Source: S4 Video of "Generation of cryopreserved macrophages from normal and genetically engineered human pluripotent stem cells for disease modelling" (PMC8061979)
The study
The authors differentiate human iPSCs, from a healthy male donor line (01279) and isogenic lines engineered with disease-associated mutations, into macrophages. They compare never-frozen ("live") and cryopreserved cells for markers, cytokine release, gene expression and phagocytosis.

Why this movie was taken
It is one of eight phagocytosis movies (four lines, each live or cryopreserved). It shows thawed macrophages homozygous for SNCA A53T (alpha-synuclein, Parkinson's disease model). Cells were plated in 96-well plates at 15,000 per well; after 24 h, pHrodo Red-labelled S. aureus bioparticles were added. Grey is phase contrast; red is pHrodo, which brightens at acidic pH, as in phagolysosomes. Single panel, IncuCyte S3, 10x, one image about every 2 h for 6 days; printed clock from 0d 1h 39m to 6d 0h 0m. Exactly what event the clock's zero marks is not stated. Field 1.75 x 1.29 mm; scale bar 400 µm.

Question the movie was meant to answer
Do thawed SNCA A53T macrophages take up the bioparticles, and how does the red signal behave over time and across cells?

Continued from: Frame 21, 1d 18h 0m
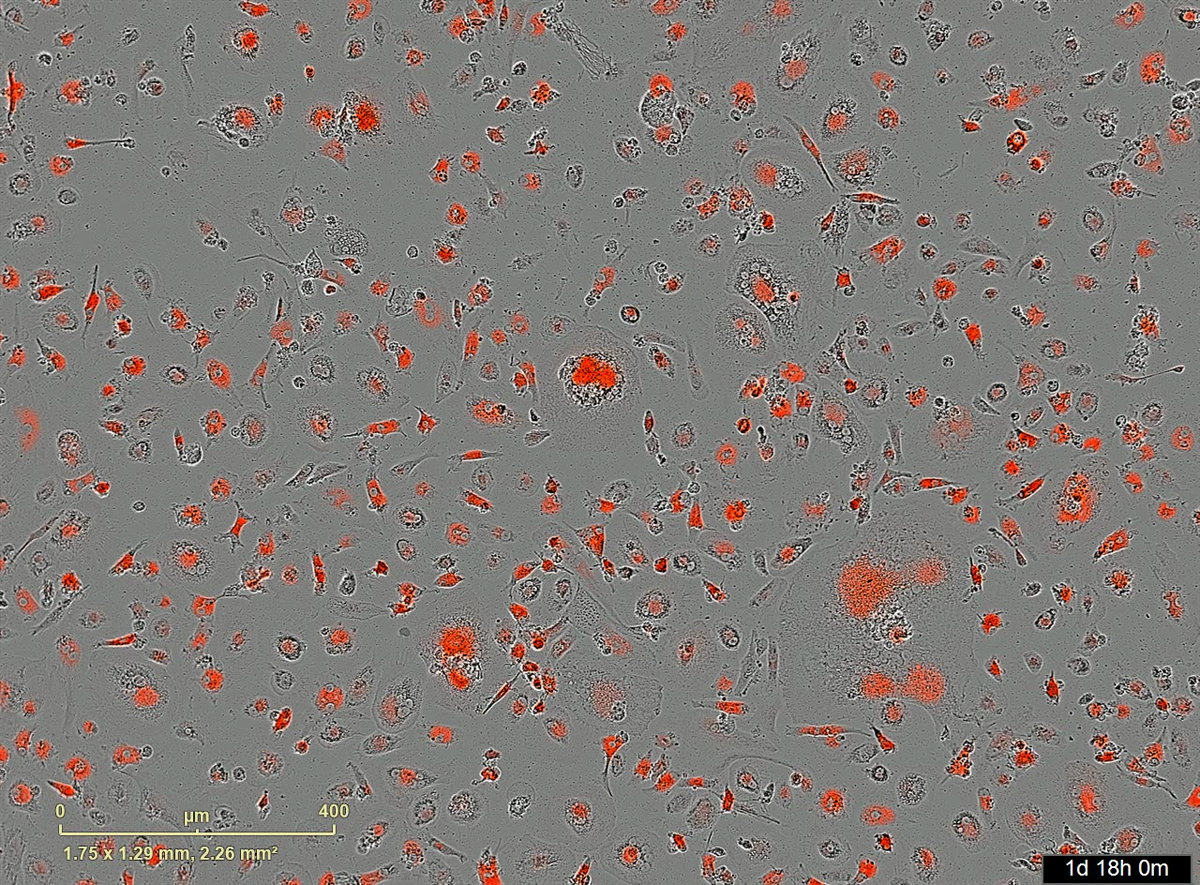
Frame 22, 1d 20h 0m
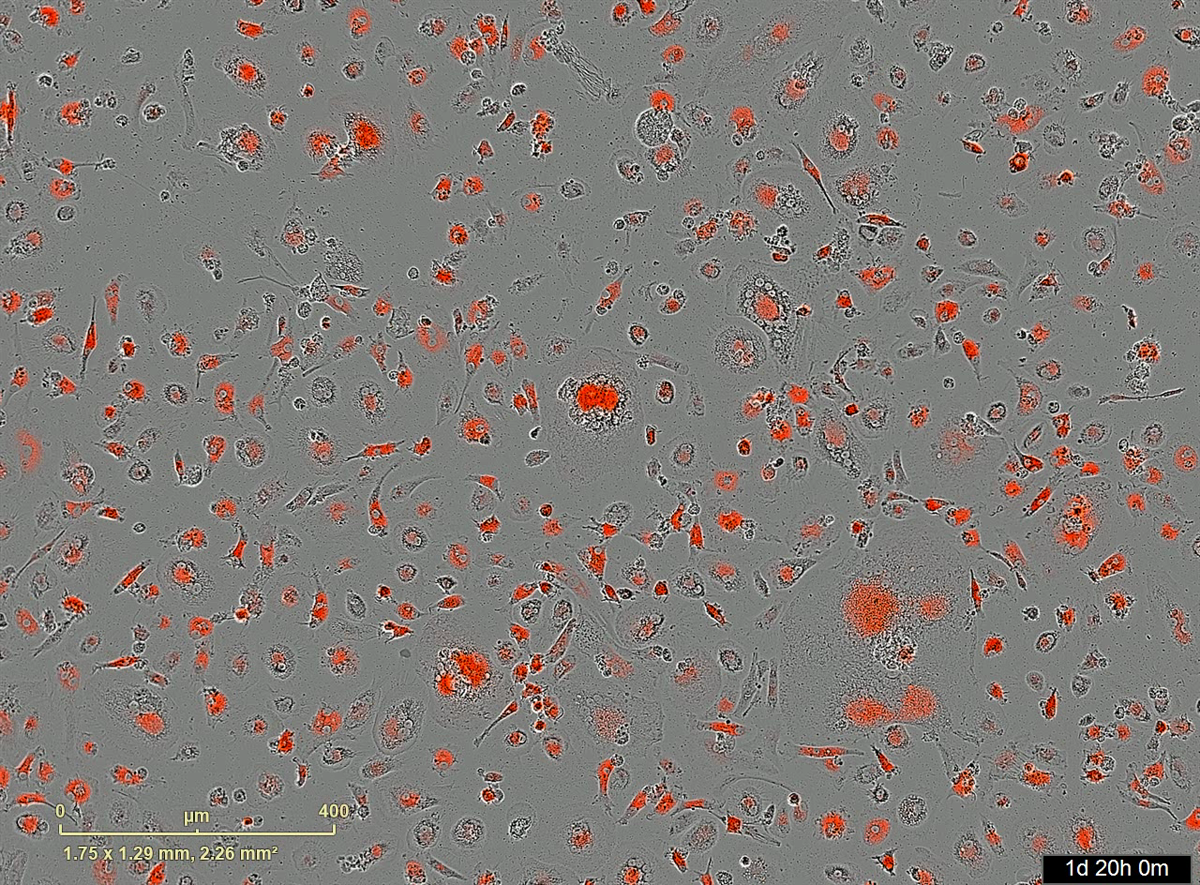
The giant macrophages keep repositioning acidified cargo inside their own cytoplasm, at different rates. The central giant's compact pHrodo core becomes a notched, two-lobed body within two hours, with its vacuoles crowded mostly on one side, so the core of 1d 18h was another temporary state. In the lower giant, the two stacked masses turn to lie side by side and sit deeper among the vacuoles. Phagolysosomes and vacuoles probably shift together as the microtubule array or nuclei move, though rearrangement within a fixed array would look similar.

The right-hand giant changes little: its upper lobes and its two joined lower lobes persist, so its sorting is slower or has paused.

Above the central giant, a vacuolated macrophage now shows larger, clearer vacuoles ringing a modest pHrodo centre. They may be swelling or merging, although focus could contribute. Smaller cells keep moving while loaded, with no obvious population-wide gain or loss of signal.

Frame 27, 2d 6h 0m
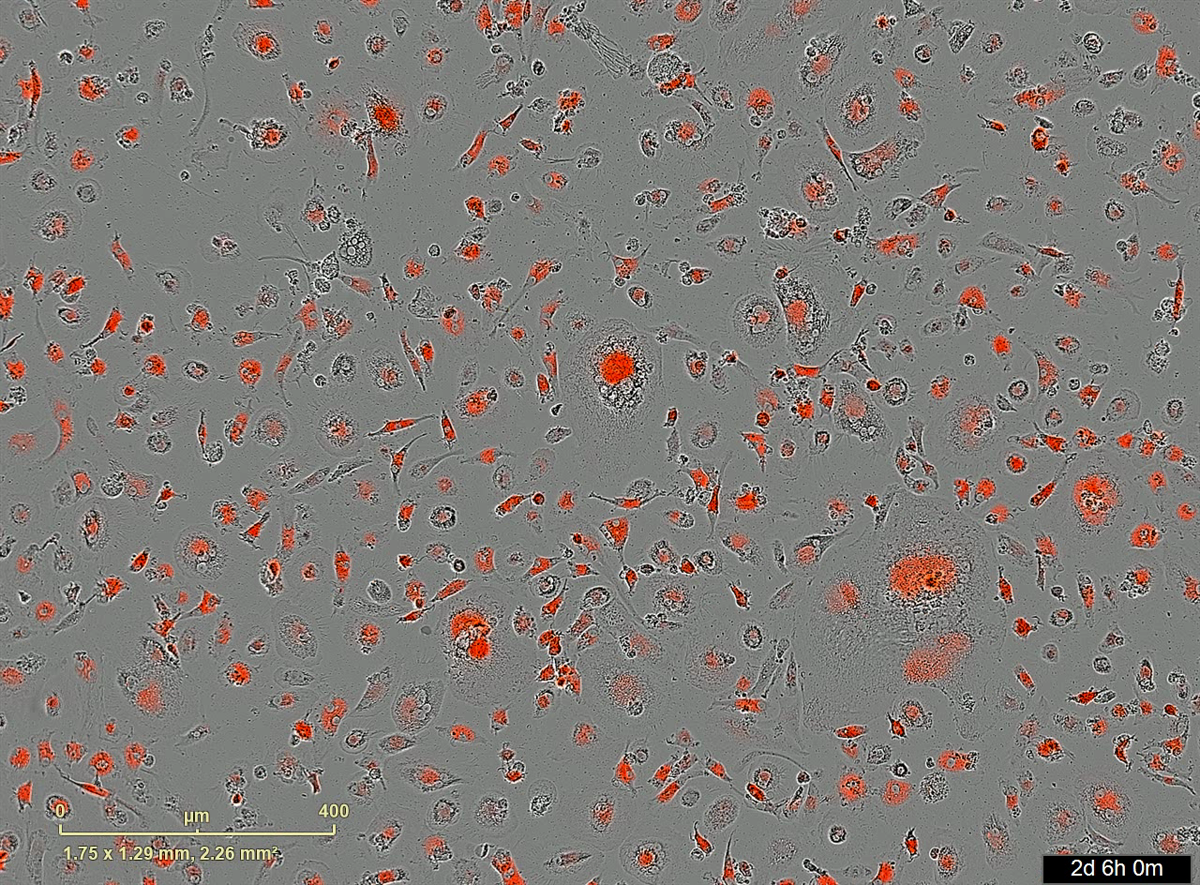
The right-hand giant macrophage moves a whole group of acidified phagolysosomes across its cytoplasm. One of its two lower lobes draws out into a streak by 2d 0h, curves up the side of the sheet by 2d 2h, separates by 2d 4h, and ends as a rounded patch beside the upper mass. The group covers about 130 µm in roughly 8 h. Motors can carry single vesicles far faster, so this slow, coherent journey suggests many short runs averaged out, or cargo carried along with migrating nuclei and their microtubules. It further favours one syncytium, although a separate cell sliding beneath the sheet remains possible. Meanwhile the paler upper side lobe rejoins its neighbour, and by 2d 6h the mass broadens over the vacuolated region.

The central giant reunites its lobes into one core by 2d 0h and holds it, with vacuoles packed beside it. The lower giant's masses stack again around its vacuoles. The vacuolated macrophage above the central giant elongates, and its vacuoles look less enlarged, so any swelling was not sustained. Smaller cells remain motile and loaded. Summed pHrodo across the field slips by several per cent and the right-hand giant loses rather more, so the plateau held since 14h may be ending through degradation, dye loss or less uptake.

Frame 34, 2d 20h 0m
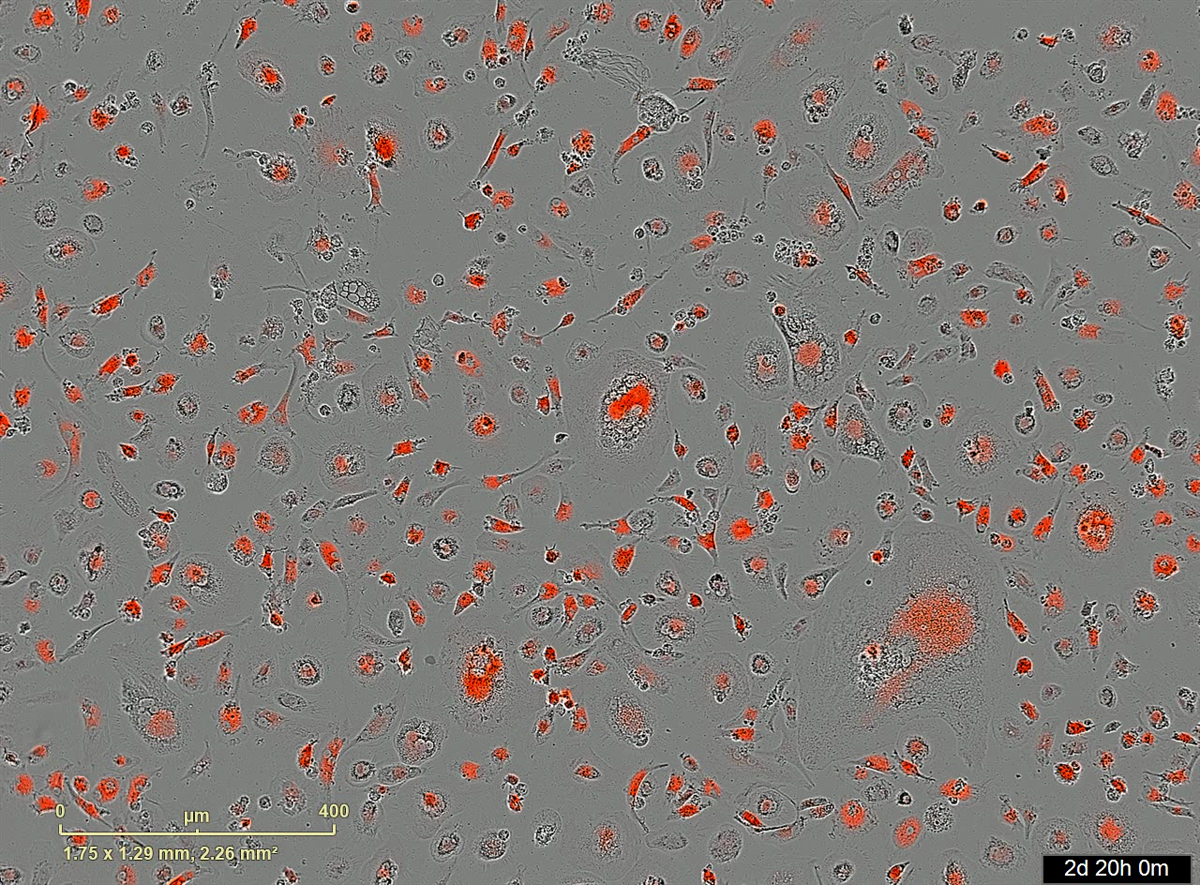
The right-hand giant macrophage pools most of its acidified cargo into one domain and separates it from its vacuole cluster. The lower pHrodo oval stretches toward the upper mass by 2d 8h and joins it by 2d 10h. By 2d 14h most of the signal is in one broad upper mass, with only a paler streak left behind, and a faint bridge links the two again at 2d 20h. The side patch that arrived by 2d 6h was short-lived, dwindling by 2d 10h. Meanwhile the cluster over the upper mass becomes a compact group next to it, mostly pHrodo-poor but still holding a bright body, while a separate row of smooth, clear vacuoles rims the pool on its outer side. Repeated exchange between poles further favours shared cytoplasm, probably with motors sorting the compartments differently. The mass is paler and also more spread out, but its summed pHrodo has fallen by roughly a tenth, so dilution alone does not explain it; degradation or dye loss probably contributes.

The sheet's lower edge now bends deeply around a small round macrophage beneath it, as if pinned at its corners. The central giant's core bends into a notched band ringed by vacuoles, and its outline becomes a more compact oval. Smaller cells remain motile and unevenly loaded, and the field's total signal holds just below its earlier plateau.

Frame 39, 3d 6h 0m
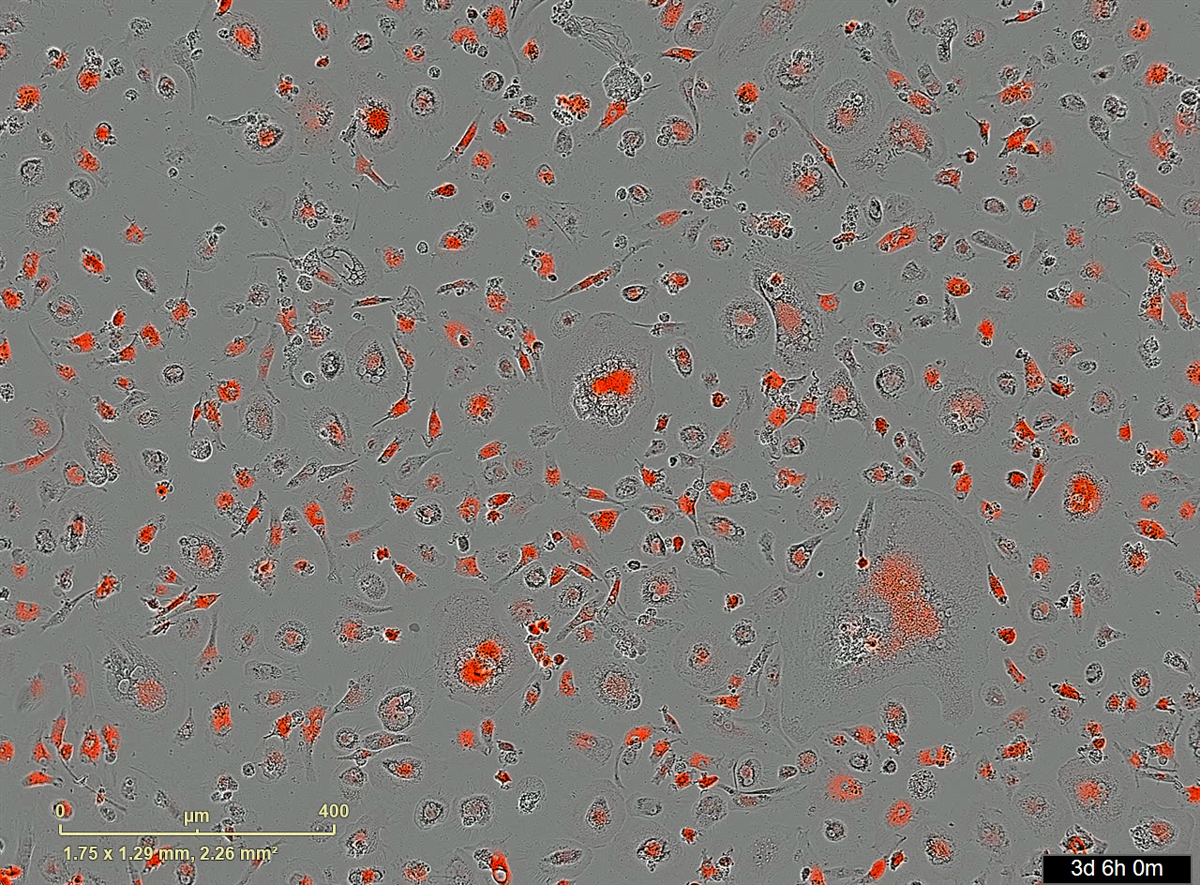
The right-hand giant macrophage finishes pulling its trailing cargo into the main pool, then spreads that pool out again. The pHrodo streak beside its vacuole cluster is still joined to the upper mass at 2d 22h, shortens by 3d 0h and is absorbed by 3d 2h. By 3d 4h the mass has two joined lobes, which form a bent band around one side of the cluster at 3d 6h. The cluster stays largely pHrodo-poor, so the two compartments remain sorted while the cargo moves. Pooling is thus another reversible state, probably set by shifting microtubule centres or nuclei.

The lower giant's elongated load shortens and by 2d 22h forms a ring around a pale, vacuolated centre, then closes in and by 3d 6h makes two touching lobes with vacuoles beside them, as a broader lamella becomes visible. The central giant segregates its vacuoles to one side of its core through 3d 4h, with thin lamella on the other.

Smaller cells keep moving and stay unevenly loaded. Acidified cargo persists past three days but is now declining: summed pHrodo across the field is about 15% below its plateau, and the right-hand giant's pool loses signal faster than the population.

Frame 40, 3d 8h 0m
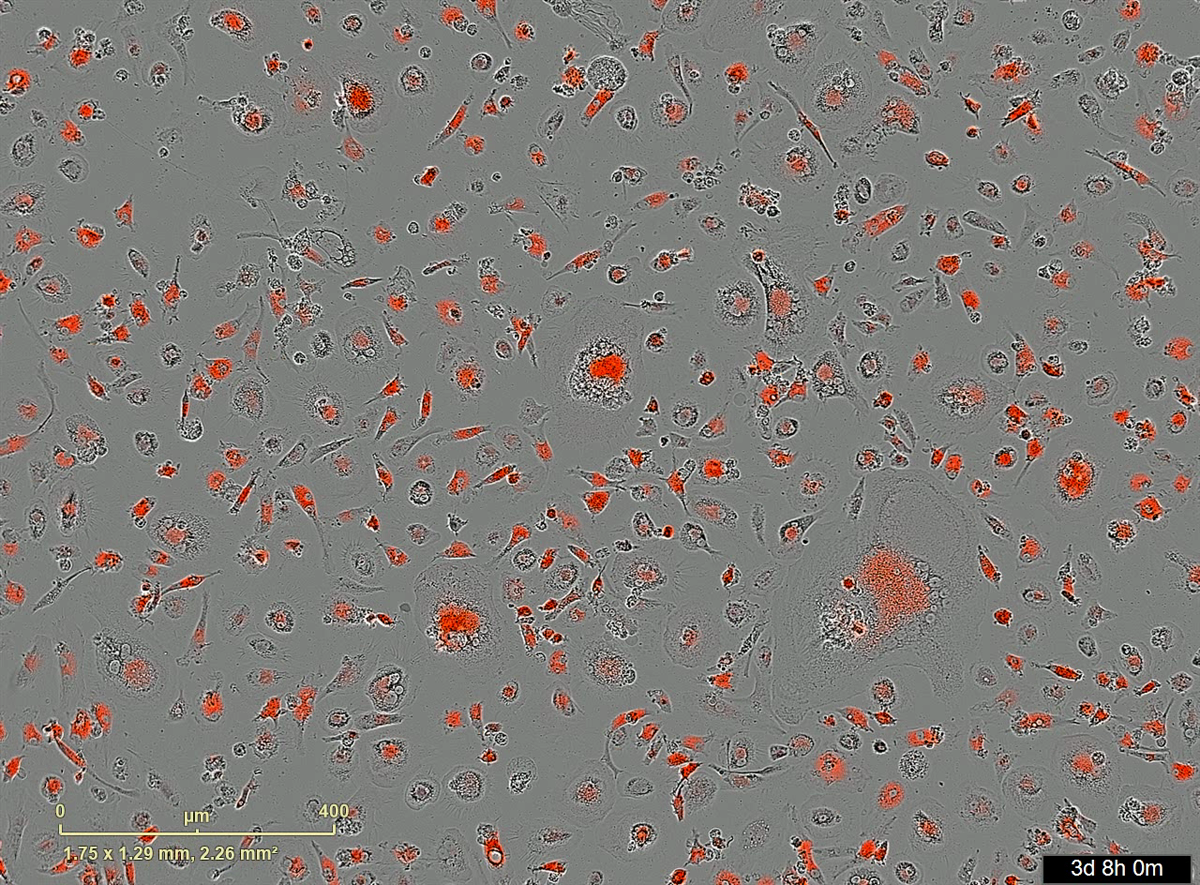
The lower giant macrophage merges its acidified cargo and sorts it away from its vacuoles, much as the right-hand giant did earlier. Its two touching pHrodo lobes become one broad mass, with vacuoles now gathered along one edge and a thin lamella spread more clearly on the opposite side. Microtubule transport probably draws the phagolysosomes together, although movement of the nuclei could carry them too.

In the right-hand giant, the bent band fills into a broader single mass beside its vacuole cluster, so that band was brief. A small, brightly loaded body, previously at the tip of a spindle cell near the sheet's edge, now lies over or within the sheet beside the cluster, which already held a bright body of its own. The newcomer may be a small macrophage crawling across, or a dying cell or fragment being taken up; nothing here shows engulfment.

The central giant's core becomes a little rounder. Smaller cells keep moving, with loading still uneven and no clear change in the population within these two hours.

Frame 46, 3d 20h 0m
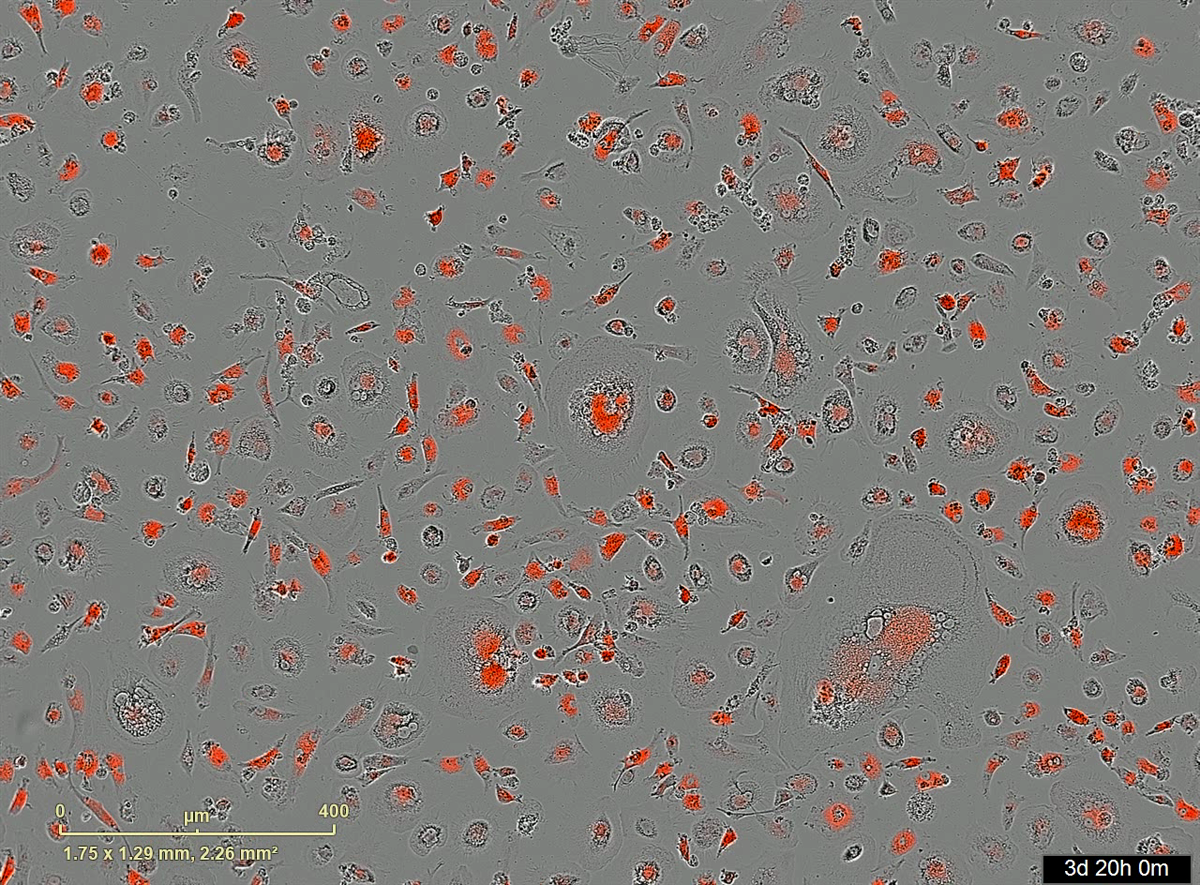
The right-hand giant macrophage undoes its pooling, sending acidified cargo back along its long axis, and it is losing signal as it does so. A paler pHrodo patch appears beside the lower vacuole cluster by 3d 12h, links with the upper mass by 3d 16h, and the two form one long band by 3d 18h. By 3d 20h the load is split between two diffuse lobes with a pale gap between them. Microtubule transport or moving nuclei probably stretched the pool. Its summed pHrodo falls by about a quarter over these 12 h, so its paleness is more than dilution; degradation, dye loss or export could explain it. At 3d 20h a new vacuole about 30 µm across stands at the outer edge of the upper mass, with only weak signal inside. The sheet also spreads a smooth, organelle-poor dome of lamella, edged with granules, clear from 3d 12h.

The small bright body enters the vacuole cluster by 3d 12h, and bright material stays with that cluster to the lower tip. This makes incorporation or firm attachment likelier than crawling across, but uptake is unproven.

The lower giant's merged load loosens, then becomes two stacked lobes by 3d 18h. The central giant's core ends curved around a pale notch, inside a clearer surrounding lamella. Smaller cells stay loaded, while the field's total continues a slow decline.

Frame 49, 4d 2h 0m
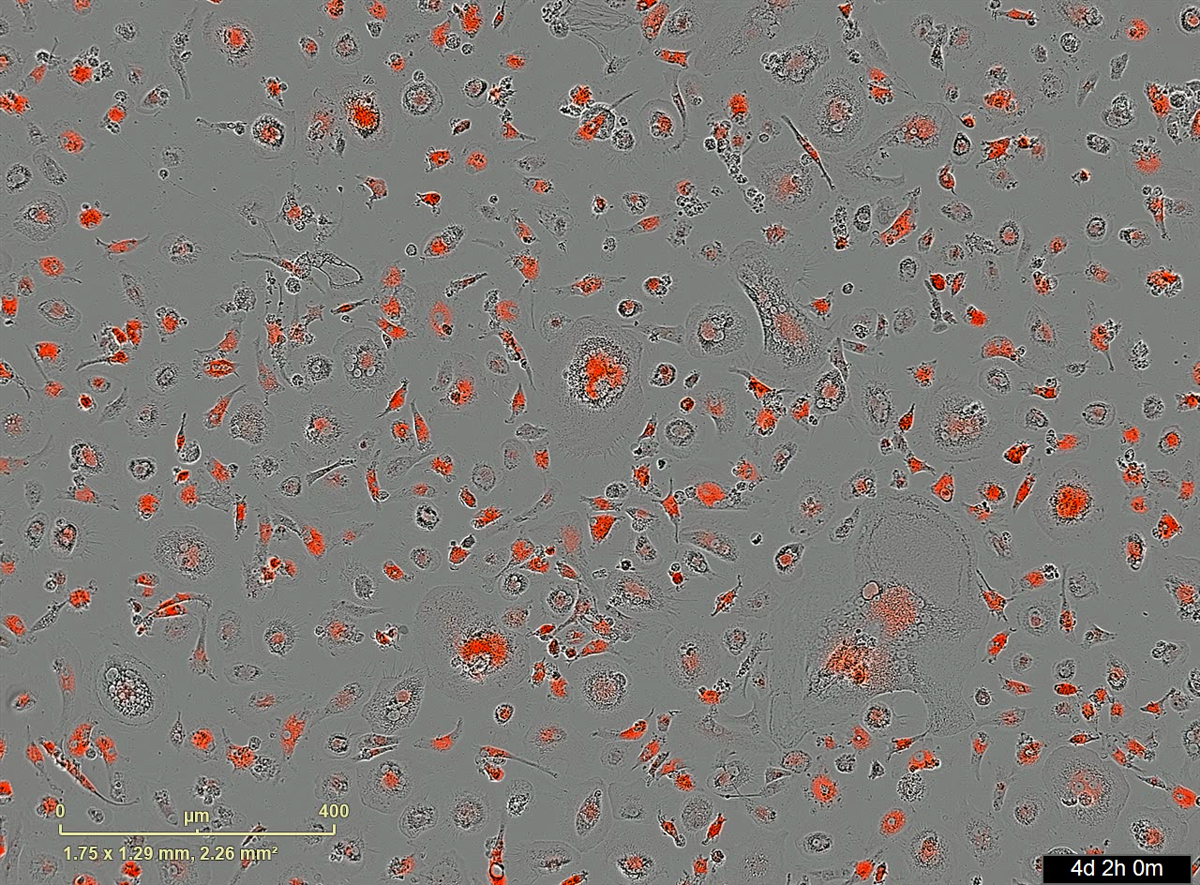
The right-hand giant macrophage concentrates acidified cargo in the large vacuole that appeared beside its upper mass. Its interior brightens roughly threefold in pHrodo between 3d 20h and 4d 2h while it rounds and shrinks, so large clear vacuoles are not always outside the acidic pathway; acidification, delivery by fusing phagolysosomes or loss of water would all fit. Elsewhere the long band becomes two more separate masses by 4d 0h: a diffuse one beside this vacuole, and a denser one mixed with the lower vacuole cluster. The small bright body cannot be told apart from that denser mass, which could be incorporation or simple overlap. The sheet's lower edge, already concave around a small macrophage, stands out more sharply between its attached corners, suggesting local actomyosin tension.

The lower giant rejoins its acidified cargo and wraps it around its vacuoles. Its two stacked pHrodo lobes are still distinct at 3d 22h, link along one side of the vacuoles by 4d 0h, and form an arch over them by 4d 2h, probably as microtubules or nuclei shift.

The central giant's core stays notched, but its opening reorients. Above it, two vacuolated macrophages that were touching move apart, so contact there did not lead to fusion. Small cells remain motile and loaded past four days, with little change in the field's total during these six hours.

